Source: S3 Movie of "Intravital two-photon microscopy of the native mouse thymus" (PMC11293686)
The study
The authors develop a way to image the thymus in its normal place in living, anaesthetised, ventilated mice. The chest is opened between two ribs and a small ring-shaped holder is glued to the thymus to reduce motion from heart and lungs. They use it to compare thymus blood vessels in untreated mice and in mice given sublethal irradiation.

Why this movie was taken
It is a representative recording from an untreated 10-week-old UBC-GFP mouse (GFP in all cells). This file shows only the red channel of S2 Movie, displayed in grey; GFP and autofluorescence are not shown. Grey is Evans blue, injected into the blood behind the eye. It labels the blood plasma, so red blood cells inside vessels appear as dark, unlabelled shapes (negative contrast); the dye can also label the thymus capsule non-specifically. Single panel, 300 frames. Scale bar about 50 µm. Videos in the study were recorded at 30, 60 or 120 frames per second; the rate for this one is not stated and no clock is printed.

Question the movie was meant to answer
What can be seen inside the vessels of the untreated thymus over time, and how steady is the view?

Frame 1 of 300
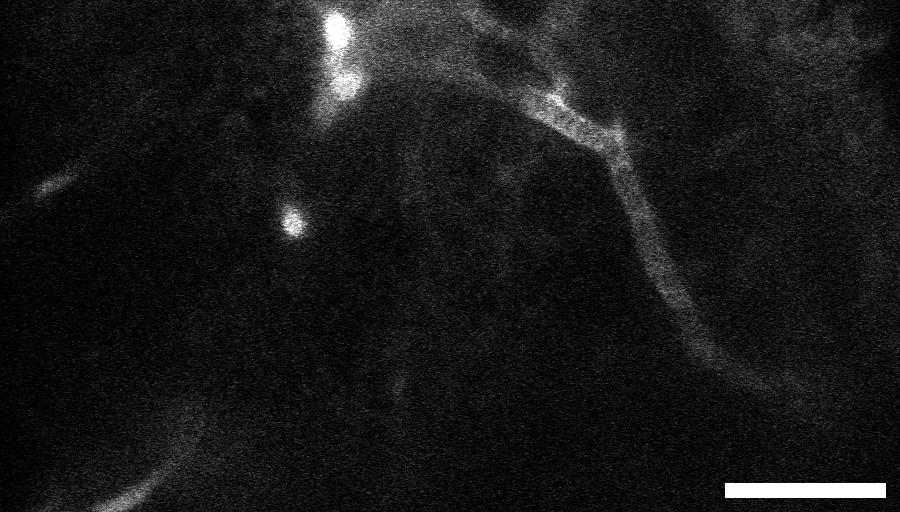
The mouse thymus is fed by fine blood vessels threading between densely packed thymocytes. They supply oxygen and nutrients, and across some of their walls progenitors enter and mature T cells leave. Evans blue binds plasma albumin, so an intact endothelium should hold most of it in the lumen, while red cells exclude it and appear dark. Known work describes cortical capillaries as relatively tight, and irradiation can injure endothelium; this untreated animal provides the baseline for flow, wall integrity and stability in a chest that still beats and breathes.

At this moment one capillary-sized vessel, roughly 8–10 µm wide, is filled with labelled plasma. It bends sharply at a small spur, probably a branch point, and fades at its far end, probably where it leaves the focal plane. The surrounding parenchyma stays dark, which fits dye being largely retained, though one frame cannot measure leakage. The vessel's grainy lumen shows no red cell I can outline confidently, and flow cannot be judged yet. The compact, cell-sized bright bodies away from this vessel may be dye-laden macrophages or vessels seen end-on. The curved strand at the opposite edge of the field could be another vessel or labelled capsule.

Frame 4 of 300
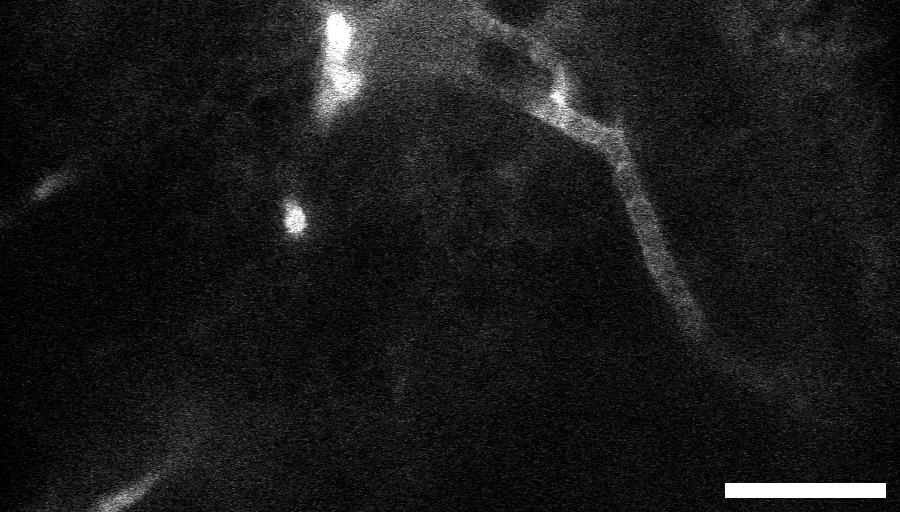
Blood is probably moving through the capillary from its far end toward the bend and junction. Its plasma signal is now interrupted by dark, roughly cell-sized patches just past the bend and further along, while the vessel's outline stays nearly fixed. That is what red cells excluding Evans blue would produce as they squeeze along in single file. From frame to frame the pattern as a whole advances about 5 µm toward the bend, roughly 0.15 mm/s at 30 frames per second or 0.6 mm/s at 120, plausible for a capillary. Three steps are few, so the speed is approximate.

A second fine vessel now shows more clearly, curving around a dark island of tissue to join the capillary just before the bend. This is a more convincing junction than the spur noted earlier. A limb on the other side of the junction leads toward a broad, hazy plasma-filled region, possibly a larger vessel out of focus.

The branch sharpens while the capillary's far end dims slightly, probably because heartbeat or breathing tilts the tissue by a few micrometres; at the study's frame rates this interval lasts only 25–100 ms. The parenchyma shows no new dye.

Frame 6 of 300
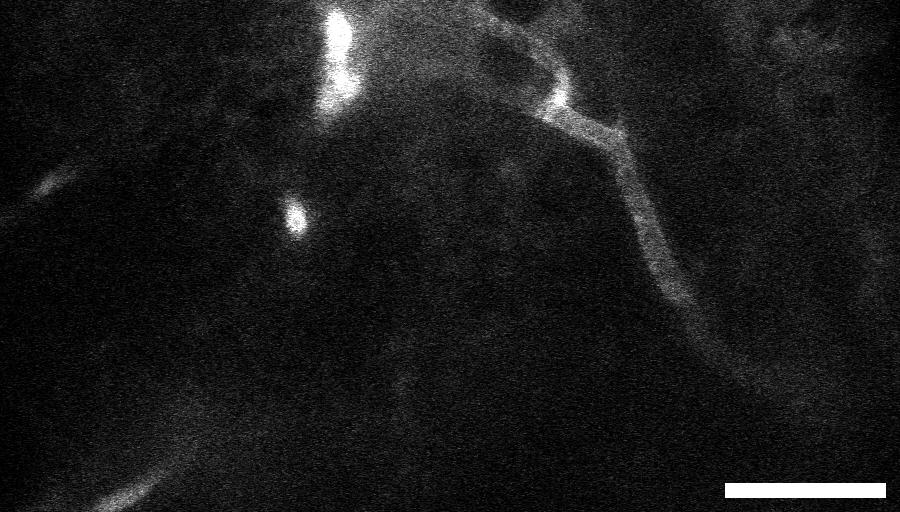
Blood keeps running along the capillary toward the junction, and plasma now fills the stretch beyond the bend more evenly: the dark patches seen there two frames ago have mostly gone, while the vessel keeps its course and width. This fits red cells having moved on and left a plasma-rich stretch, as capillaries elsewhere often carry red cells in uneven trains. The pattern in the lumen advances about 3.5–4 µm per frame, or 0.1–0.5 mm/s across the possible frame rates, so a red cell moves about one cell length between frames. Scan noise adds to the patchiness.

The curved branch now forms a continuous plasma-filled path into the capillary, strengthening the case for a junction. The other limb, leading toward the hazy region, dims next to the junction. Red cells could be occupying it, but a slight focal shift is at least as likely, since the capillary's far end also blurs.

Lateral movement is only about a micrometre, and the parenchyma shows no dye build-up.

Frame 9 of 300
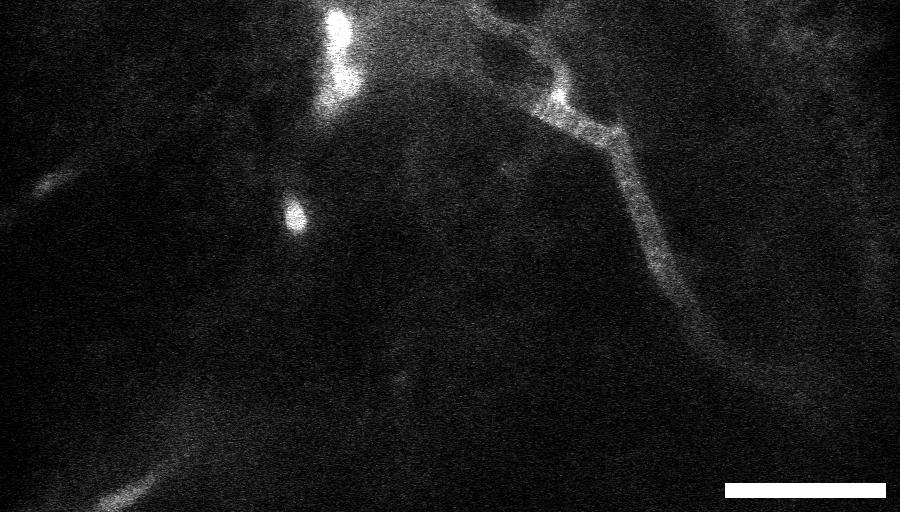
The capillary stays perfused and a plasma-rich stretch travels along it toward the bend. Its centre moves from almost 50 µm beyond the bend to about 36 µm beyond it in three frames, a steady 4 µm per frame, while fine dark gaps, probably red cells, break up the plasma between the junction and the bend. Tissue sway would shift the vessel wall as well, but the wall stays within a micrometre or two, so this is blood moving in the lumen. It is the clearest sign so far that flow runs from the capillary's far end toward the junction.

The limb leading toward the hazy region regains a little signal next to the junction in this frame only, a change small enough to come from scan noise or a slight shift in focus. It argues against a lasting blockage, but says little about flow in the limb.

The curved branch stays continuous, and the parenchyma gains no lasting dye. At 25–100 ms, this interval could be part of one heartbeat, although no cycle is established.

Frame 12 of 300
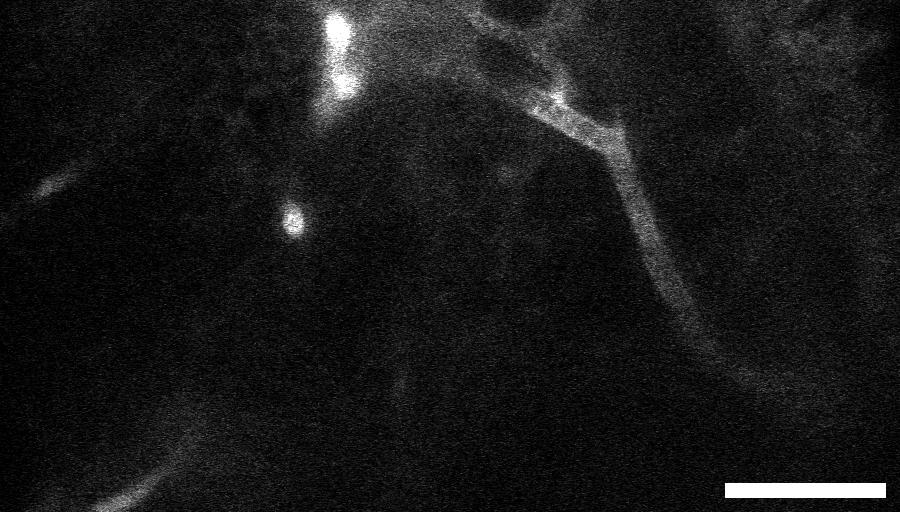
The thymus probably shifts or tilts slightly in depth with heartbeat or breathing, bringing a different part of the vessel network into focus while the capillary stays perfused. The curved branch, continuous a moment ago, becomes patchy and then faint. Over the same interval, the limb leading toward the hazy region gains signal, and the capillary's far end can be traced further. This reverses the earlier pattern of a sharp branch and a blurred far end, which strengthens the case for tissue motion. Red cells passing through could add to the branch's patchiness, but they would not easily explain the opposite changes elsewhere, and nothing here shows that the branch has closed.

The plasma-rich stretch beyond the bend keeps coming toward the bend at about 4 µm per frame while focus changes around it. It is therefore carried by flow and not created by the tissue motion.

A faint round profile about 7 µm across persists in the parenchyma. It could be a capillary seen end-on or a cell, and is not evidence of leakage.

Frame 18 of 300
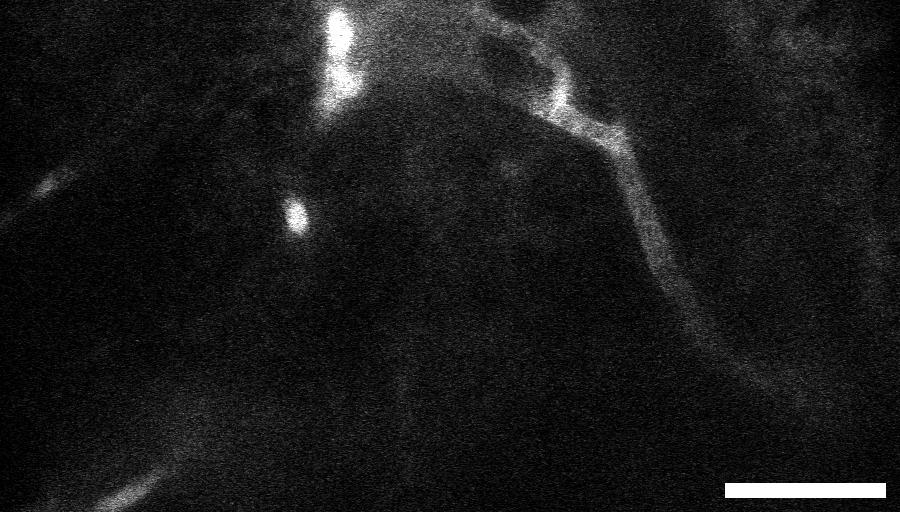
The thymus has probably swung back toward its earlier depth, bringing the curved branch into focus again. From its faint state, the branch fills in progressively over the last three or four frames until it is continuous with the capillary and brightest at the junction, while the limb leading toward the hazy region fades. This supports the view that the branch stayed open and perfused throughout.

The branch was also sharp around frames 5–7, so a full swing may take roughly 11–12 frames. That is about 0.1 s at 120 frames per second, near a mouse heartbeat, or 0.4 s at 30, nearer a ventilator breath. One return cannot establish a rhythm or tell these apart.

Inside the capillary, the plasma-rich stretch seen further along now reaches the bend, having covered about 25 µm in six frames, or 4–4.5 µm per frame. Red-cell-rich blood follows it, and the same stretch has now been followed for about a dozen frames, so flow from the far end toward the junction is well supported. Lateral drift is about 2 µm, and the parenchyma shows no dye build-up.

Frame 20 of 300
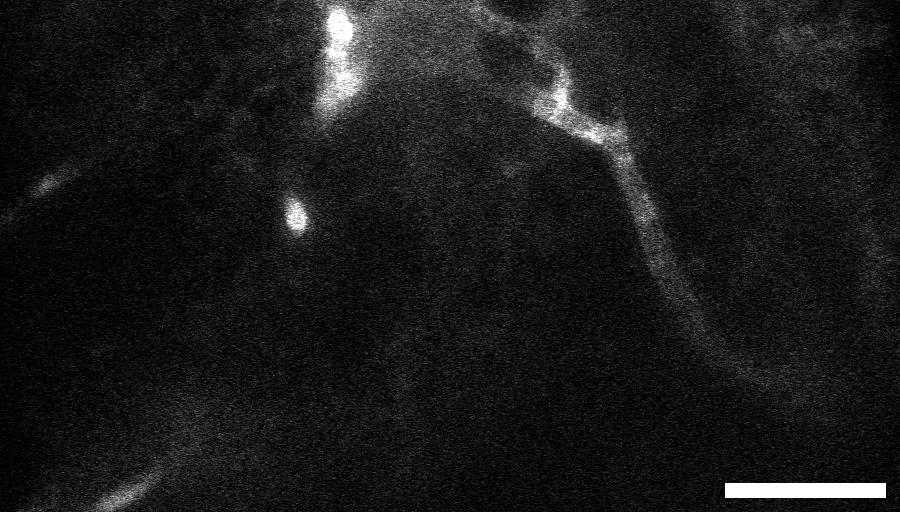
The thymus is jolted in depth and springs back at once. For a single frame, the curved branch vanishes and the limb beyond the junction appears as a continuous capillary-sized vessel arching to the bright elongated body. By the next frame the branch and junction are back almost exactly where they were. The vessels shift sideways by about 3 µm, so different depths came into view and no vessel opened or closed. The excursion lasts about one frame, 8–33 ms, too brief for a ventilator breath. A heartbeat is also doubtful, because none of the preceding frames shows a similar kick; a twitch, a gasp or a recording fault is possible.

This revises the earlier idea of a larger vessel: the haze is probably mostly this arched capillary out of focus. The isolated bright oval briefly becomes a ring with a darker centre, which could be a vessel in cross-section or a dye-laden cell.

After the return, the earlier plasma-rich stretch is already in the segment between bend and junction, and another approaches about 20 µm short of the bend, so flow toward the junction was not interrupted. The parenchyma gains no lasting dye.

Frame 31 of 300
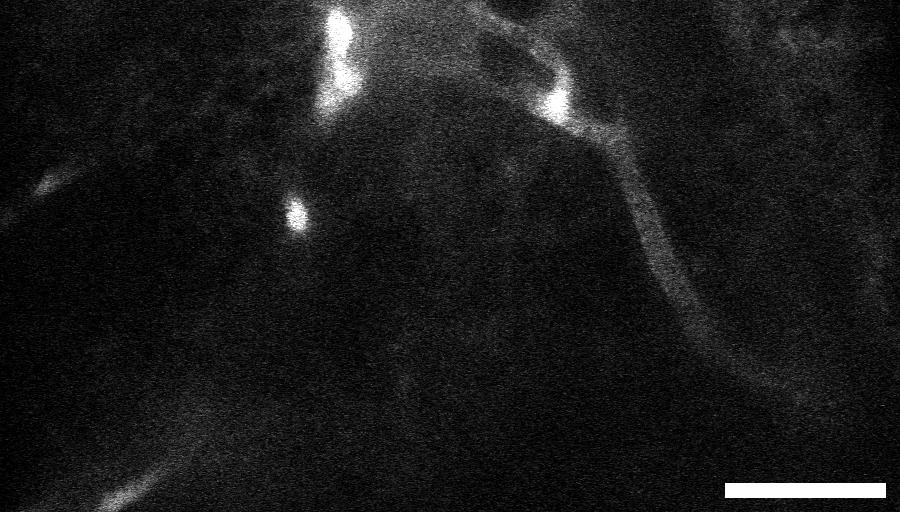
Blood carries a strong plasma-rich stretch from upstream of the bend, through the connecting segment and up to the junction. At frame 20 it lay about 20 µm short of the bend; it passes the bend near frame 25 and now lights up the junction. The bend side dims first, as expected if red-cell-richer blood follows the plasma. Its last 25 µm take about seven frames, around 0.1 mm/s at 30 frames per second or 0.4–0.5 mm/s at 120, plausible for a capillary and close to the speed measured before.

The stretch crosses more than one swing of the tissue without changing pace, so focus alone cannot explain it. A slight tilt does contribute to its brightness at the junction, since the curved branch sharpens at the same time and the connecting segment looks narrower. The capillary beyond the bend stays open and clearly outlined, with about 1–2 µm of sideways drift. No frame here repeats the earlier jolt, and the parenchyma gains no lasting dye.

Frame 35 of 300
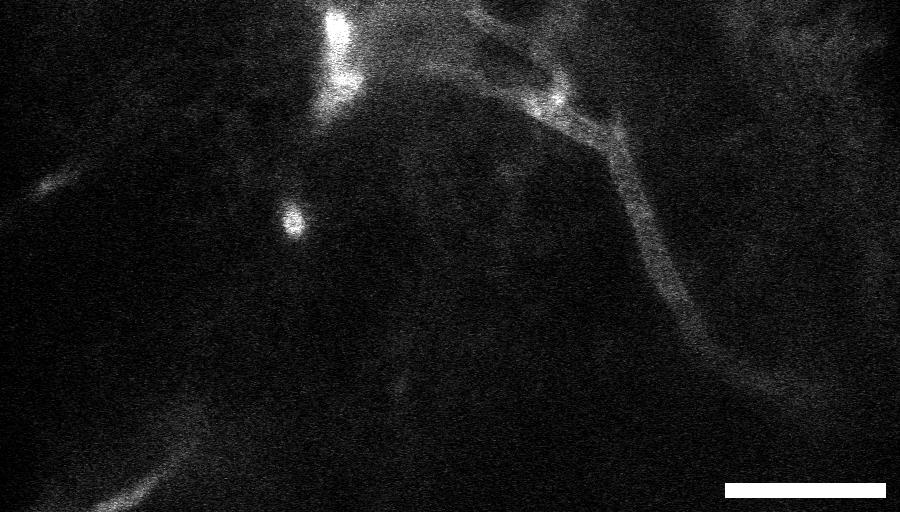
Blood carries the plasma-rich stretch out of the junction and into the arched limb. Over four frames the junction's strong signal fades while the limb brightens outward from the junction. Its signal exceeds anything the earlier swings produced, and the bright front advances along it by about 4–5 µm per frame. The limb is therefore a downstream path for the capillary's blood, and the junction is left patchy, as following red cells would make it.

The thymus is also swinging in depth again, which helps bring the limb into view. The curved branch fades step by step, the connecting segment regains its width, and the capillary's far end can be traced further. These opposite changes match the earlier swing, as does a drift of up to 2 µm in the bright oval.

The branch was sharp near frames 6, 17 and 30, so a cycle of about 12 frames gains support, though breath and heartbeat remain indistinguishable without the frame rate. The vessels stay perfused, and the parenchyma gains no lasting dye.

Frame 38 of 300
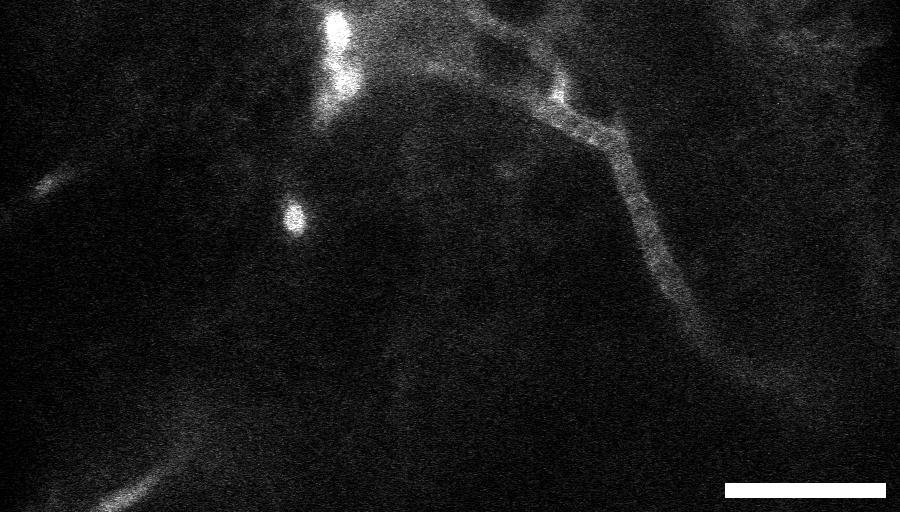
Blood carries the plasma-rich stretch further along the arched limb, away from the junction and toward the bright elongated body. The limb is brightest at the third frame, where it runs continuously into the junction; one frame later the bright patch lies further along and the part near the junction has dimmed. A shift in focus alone would not move a patch along the vessel. Behind it, fine dark gaps bead the connecting segment and the stretch beyond the bend, as a red-cell-rich stretch in single file would do, still advancing about 4 µm per frame toward the junction beyond the bend.

The thymus also seems to reach the turning point of its depth swing and start back. The capillary's far end fades and the root of the curved branch brightens in the last frame, so part of the limb's sudden dimming comes from focus. The limb was also favoured near frame 12, about two swings ago, which modestly supports the rhythm. Sideways drift is only 1–3 µm, and the parenchyma gains no lasting dye.

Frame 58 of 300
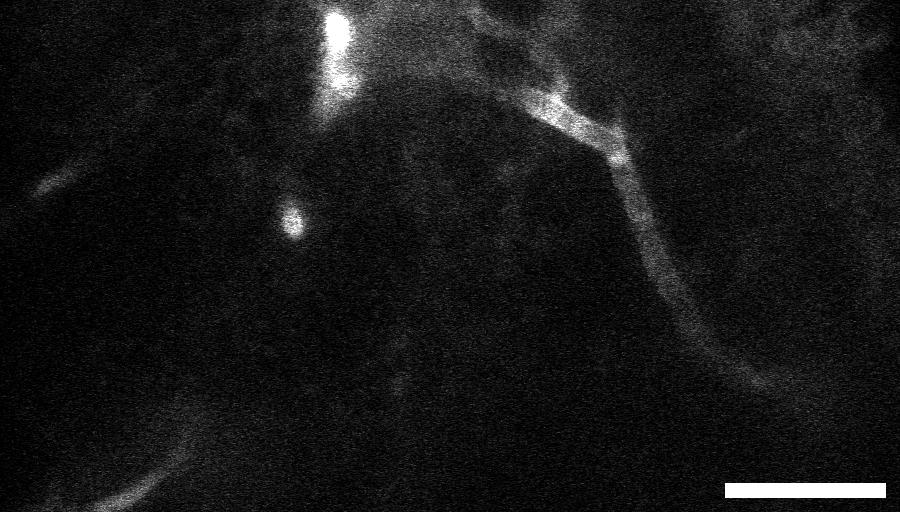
Blood flows through the capillary from its far end toward the bend and junction, and a further plasma-rich patch shows it again. It is distinct partway along the capillary about ten frames ago, shifts closer to the bend frame by frame and now sits at it. The connecting segment ahead has also brightened. The patch covers over 20 µm in the last five frames, about 0.13 mm/s at 30 frames per second or 0.5 mm/s at 120, matching the passage at frame 31. Tissue sway would not carry a patch along a nearly stationary vessel. The fine mottling around it moves with it, as red cells in the same stream would.

The curved branch was sharpest around frames 53–54 and is fading again, four swings after the peak near frame 6 or 7, so the swing takes close to 12 frames. Across the interval the vessels keep their course and width, and the parenchyma gains no lasting dye, so no vessel closure or gross leakage is evident.

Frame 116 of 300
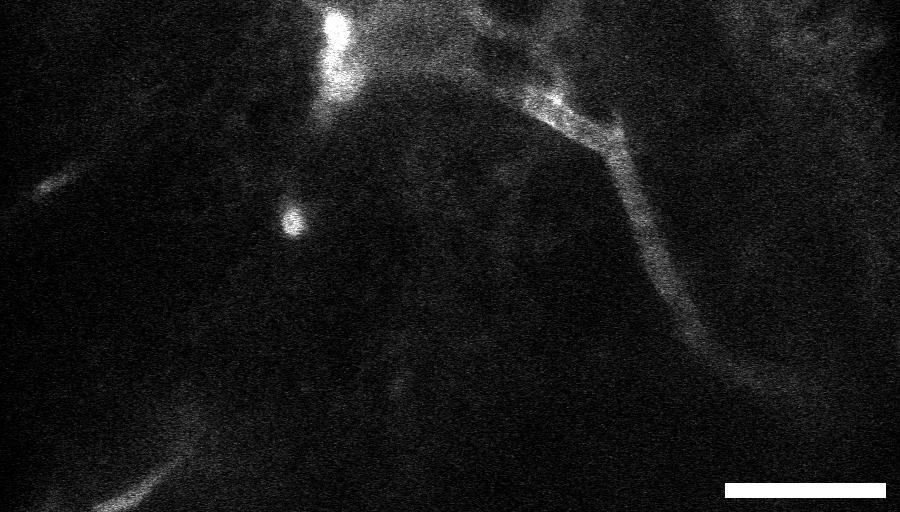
The untreated thymus keeps its vessels open and their walls grossly intact. The capillary, its bend and the junction hold the same course and width as at frame 58, to within a micrometre or two, and the parenchyma has gained no lasting dye. Only 0.5–1.9 s has passed, too short to exclude slow leakage.

Blood in the capillary has been replaced more than once. Bright and dark stretches keep moving toward the junction at about 4 µm per frame, enough to refill the clearly visible length every 20–25 frames. The strongest plasma-rich stretch reaches the junction near frame 91, and plasma then brightens along the arched limb over about the next dozen frames, repeating the passage seen at frames 31–38. The connecting segment is now finely mottled, as passing red cells would make it.

The tissue still swings in depth. The curved branch sharpens to a peak near frame 111, then fades by frame 116. Counting from frames 53–54, this fits five swings of about 11.5 frames, or roughly 150, 300 or 600 per minute at 30, 60 or 120 frames per second. The slowest would suit a ventilator and the faster two a heart. The holder evidently leaves a small, repeating motion without progressive drift.

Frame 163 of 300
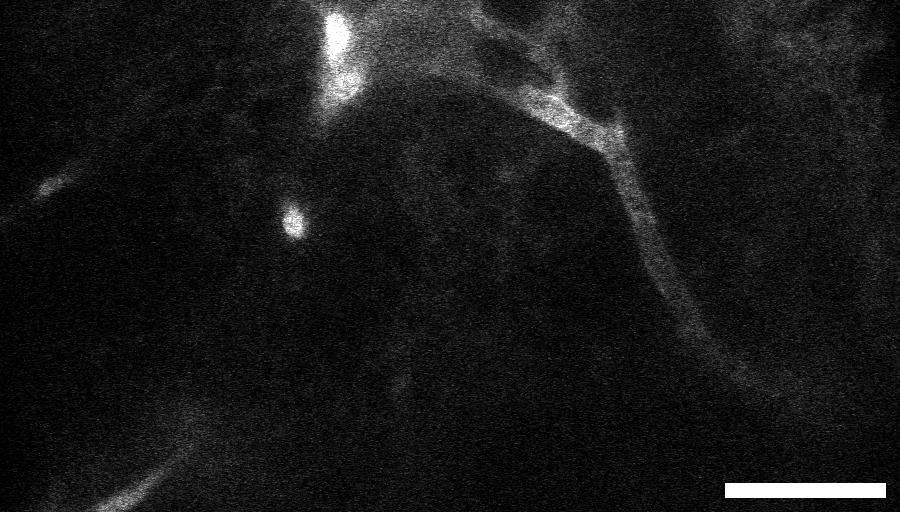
The untreated thymus keeps the same vessels perfused, with no sign of closure or gross leakage. Compared with frame 116, the capillary, bend and junction hold their course and width to within a micrometre or two, and the parenchyma gains no lasting dye, though this covers only 0.4–1.6 s. Blood still runs toward the junction at about 4 µm per frame.

The arched limb passes this blood on to the bright elongated body, which is therefore probably a perfused vessel. A plasma-rich stretch crosses the junction near frame 142 and travels along the limb until about frame 152. The lower part of the body, where the limb arrives, is ring-like near frame 153, fills around 155–161 and looks ring-like again by 163. Arriving plasma followed by red-cell-richer blood would do this, with the depth swing perhaps adding to it.

The swing repeats without building up. The curved branch peaks near frames 156–157, four swings of about 11.4 frames after the frame 111 peak. It sharpens within about three frames and fades over about six, so the stroke is probably uneven: a quick push and slower recoil. Either a breath or a heartbeat could do this.

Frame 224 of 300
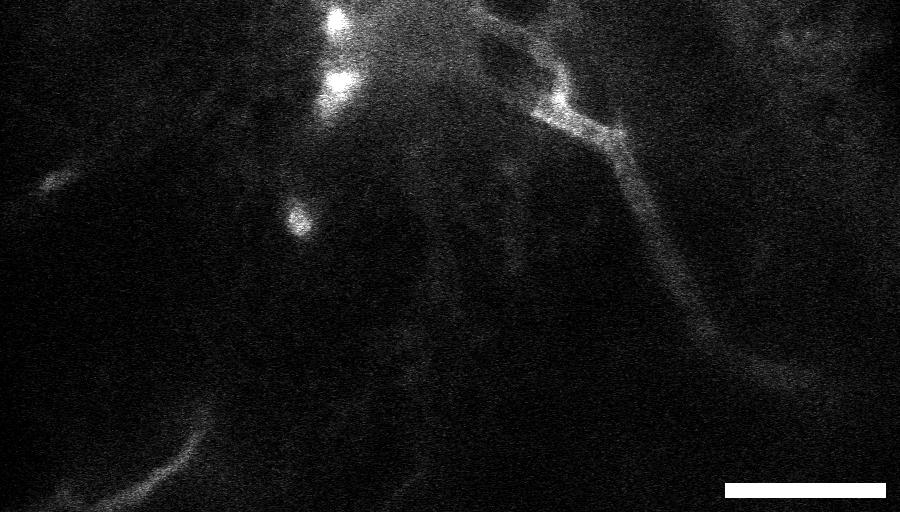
Blood in the capillary is slowing. It still runs toward the junction, but the advance per frame has fallen from about 4 µm to about 3 µm since frame 163. Downstream, a dark gap roughly 8 µm long has opened in the bright elongated vessel from about frame 208 and creeps along it, away from the isolated oval, at only about 0.5 µm per frame. It could be packed red cells or a leukocyte; either could raise the resistance, though the link is a guess. The vessel may also look slow because it runs steeply in depth.

The vessels stay perfused across these 0.5–2 s. The curved branch peaks near frames 213–214, gives way to the arched limb near 219–220, then returns by 223–224; since frames 156–157, peaks recur every 11.4 or so frames. At 219, plasma outlines dark, roughly cell-sized patches in the connecting segment, as red cells would appear.

In frame 224 a jolt begins partway through the scan. The curved branch and junction, scanned first, look normal, while the bright oval dims, the strand at the opposite edge looks longer and thinner, and faint streaks appear in the parenchyma. These are probably vessels at another depth, not leaked dye.

